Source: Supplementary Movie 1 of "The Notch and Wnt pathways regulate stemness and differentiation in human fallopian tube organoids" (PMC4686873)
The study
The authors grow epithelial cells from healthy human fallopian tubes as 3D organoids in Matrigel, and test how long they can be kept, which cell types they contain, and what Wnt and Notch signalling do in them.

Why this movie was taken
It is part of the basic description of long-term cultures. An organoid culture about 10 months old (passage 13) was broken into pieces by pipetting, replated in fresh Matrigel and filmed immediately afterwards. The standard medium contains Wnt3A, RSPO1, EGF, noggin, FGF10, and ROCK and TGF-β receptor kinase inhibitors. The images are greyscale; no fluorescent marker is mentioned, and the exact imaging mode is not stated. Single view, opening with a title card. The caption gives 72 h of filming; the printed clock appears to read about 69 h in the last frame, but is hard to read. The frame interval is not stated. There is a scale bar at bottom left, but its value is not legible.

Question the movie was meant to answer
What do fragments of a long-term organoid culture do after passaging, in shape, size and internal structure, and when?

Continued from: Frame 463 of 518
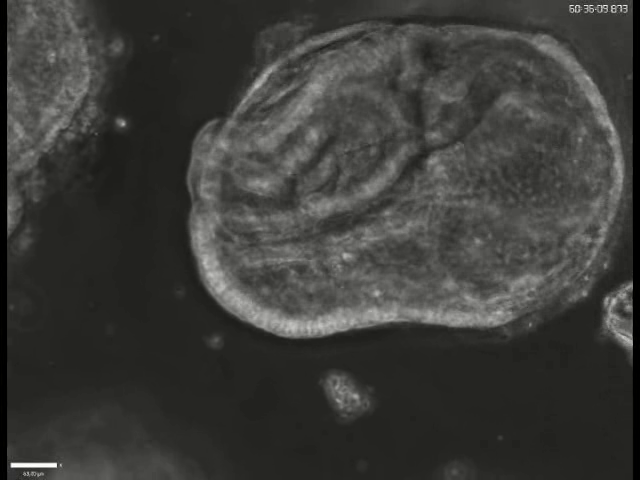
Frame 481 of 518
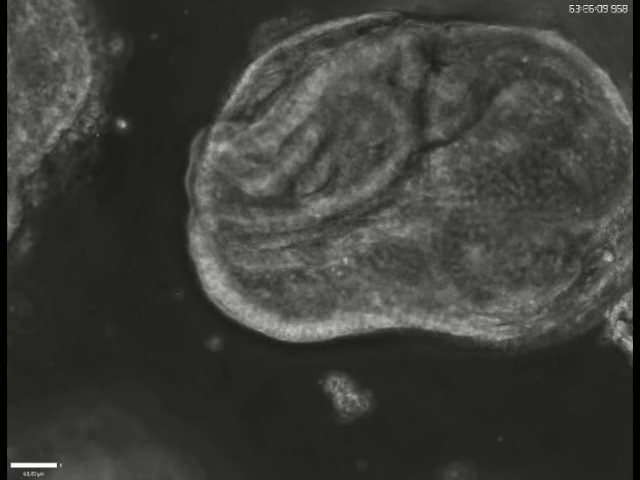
The organoid continues its third refill without a visible leak, so the epithelium is still holding the probable fluid pressure. Between 60 h 36 min and about 63 h 26 min, the thinner end advances steadily and passes out of view by about 62 h, so its full reach, and any small recoil there, can no longer be measured. The upper wall also bows out gradually by about a quarter of a scale-bar length and overlaps more of the side lobe, which fits pressure shared across the sac. The columnar wall moves out only slightly and stays thick.

The lower flank, where I proposed a weak spot, now swells toward the ring-shaped neighbour until the two nearly touch or overlap. A curved inner contour lies within a broad, streaked outer layer holding rounded bodies, probably shed cells or debris beside overlapping sheets; a hidden breach cannot be excluded.

The dividing cleft persists despite this inflation, supporting a tethered or stable infolding. The small cluster becomes slightly waisted, probably by rearrangement; divisions remain unresolved.

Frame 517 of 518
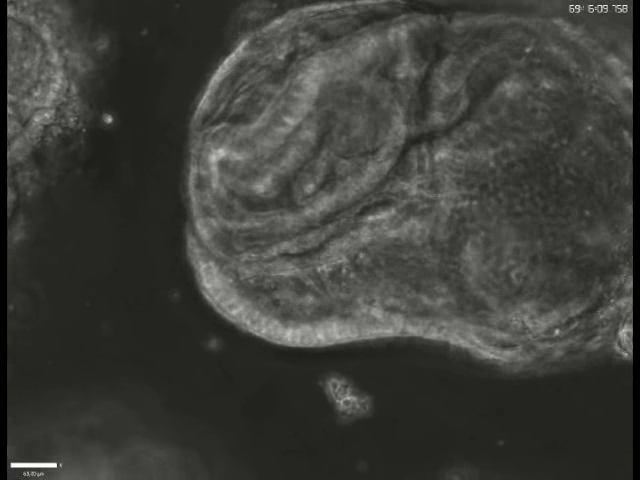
The large organoid ends the movie still inflating, its epithelium holding through roughly 69 h with no new collapse in view, though small recoils at the hidden thinner end could be missed. Pressure now reaches stiffer regions: the upper wall and the lower flank each bow out gradually by about half a scale-bar length. The upper wall spreads over the side lobe, so the notch shifts down to the columnar wall, which stays thick and nearly fixed. The dividing cleft persists, again favouring a stable or tethered infolding.

The organoid cut off by the edge of view beyond the side lobe, which had kept swelling since its small release near 51 h, collapses between about 67 h and 67 h 16 min. Its wall draws in by more than half a scale-bar length and the nearby particle follows by about a third, while the large organoid keeps swelling. This is an independent deflation, larger than its first, so build-up and release recur in at least two organoids here.

The torn sheet thus became a large, folded, probably fluid-filled sac within three days, whereas the small cluster compacted and ended slightly smaller than it began. Swelling and unfolding are well supported; proliferation remains unproven.

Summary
Fallopian tube epithelium tends to form polarised sheets around a lumen. Here, a large fragment that kept much of its sheet probably resealed it, secreted fluid inward and inflated, with the Matrigel resisting. At 0 h it looked like a collapsed organoid with a thick columnar wall, creases and one abrupt wall end. By about 10 h its clefts were sharper and that end was bending inward; between 15 and 23 h the wall became continuous around the far end, leaving granular debris outside. From about 23 to 31 h it swelled mainly at its thinner end, then more slowly. Abrupt partial deflations followed at about 35, 47 and 57–58 h, the first and third preceded by slower draw-in, and each followed by hours of refilling, most simply explained by leaks that closed again. Surrounding objects shifted toward the organoid at the largest collapses, so force passed through the matrix. A second organoid, only partly in view, swelled too and deflated at about 51 and 67 h. By 69 h the large organoid was a still folded sac, well over half larger in outline than at 20 h and extending out of view. The small cluster compacted and ended slightly smaller. Clock gaps could hide further events.

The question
The movie answers this partly. It shows clearly that one large fragment closes into a sac, enlarges and retains internal folds over about 69 h (frames 129, 253, 255, 277, 330, 409, 517), and that enlargement is interrupted by rapid deflations (330–333, 381–384, 440–447), with similar events in another organoid (403–404, 502–504). The wall becomes continuous in view, but true resealing and lumen formation are inferred from shape and mechanics. The card says growth, but no division is resolvable, so swelling, unfolding and added cells cannot be separated. Fragments differ: one neighbour forms a ring by 7 h, while the small cluster shows no growth or clear lumen. With few fragments in one view and focus shifts, the movie cannot show how typical this is or identify renewing cells. The paper's movie of a single-cell suspension shows spheroids enlarging from tiny clusters, but it is a different starting state, not a passage control.

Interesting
First, the epithelium swells for hours and recoils within minutes, repeatedly and in two organoids. A large cyst in the paper's single-cell movie also collapses abruptly and then re-expands, so this is not peculiar to torn or old tissue. It resembles the stretch, rupture and deflation cycles of Hydra spheroids (PMC8664257) and the burst–heal model of lumen oscillation (PMC13571819). I am fairly confident of pressure release, but not of where it leaks. Dye-filled lumens, a junction reporter such as ZO-1 and altered chloride secretion (forskolin, CFTR inhibitor) could test it; contraction should be checked with myosin inhibition.

Second, the thick columnar wall barely moves while the thinner end takes most of the strain. The thinner end lies where the wall closed late, so newly sealed epithelium could be the weaker part; stiffness, cell type or local matrix could also differ. The difference in movement is clear, its cause is not. Laser cuts, matrix bead tracking and staining for PAX8 and acetylated tubulin would separate these.

Third, the dividing fold persists through deflation and at 69 h despite inflation, while some other folds flatten. It may be a stable, mucosa-like infolding or a tether left from collapse. I am moderately sure it persists, since focus varies. 3D membrane imaging with EdU labelling, in organoids grown from single cells too, could distinguish growth from inherited folding.

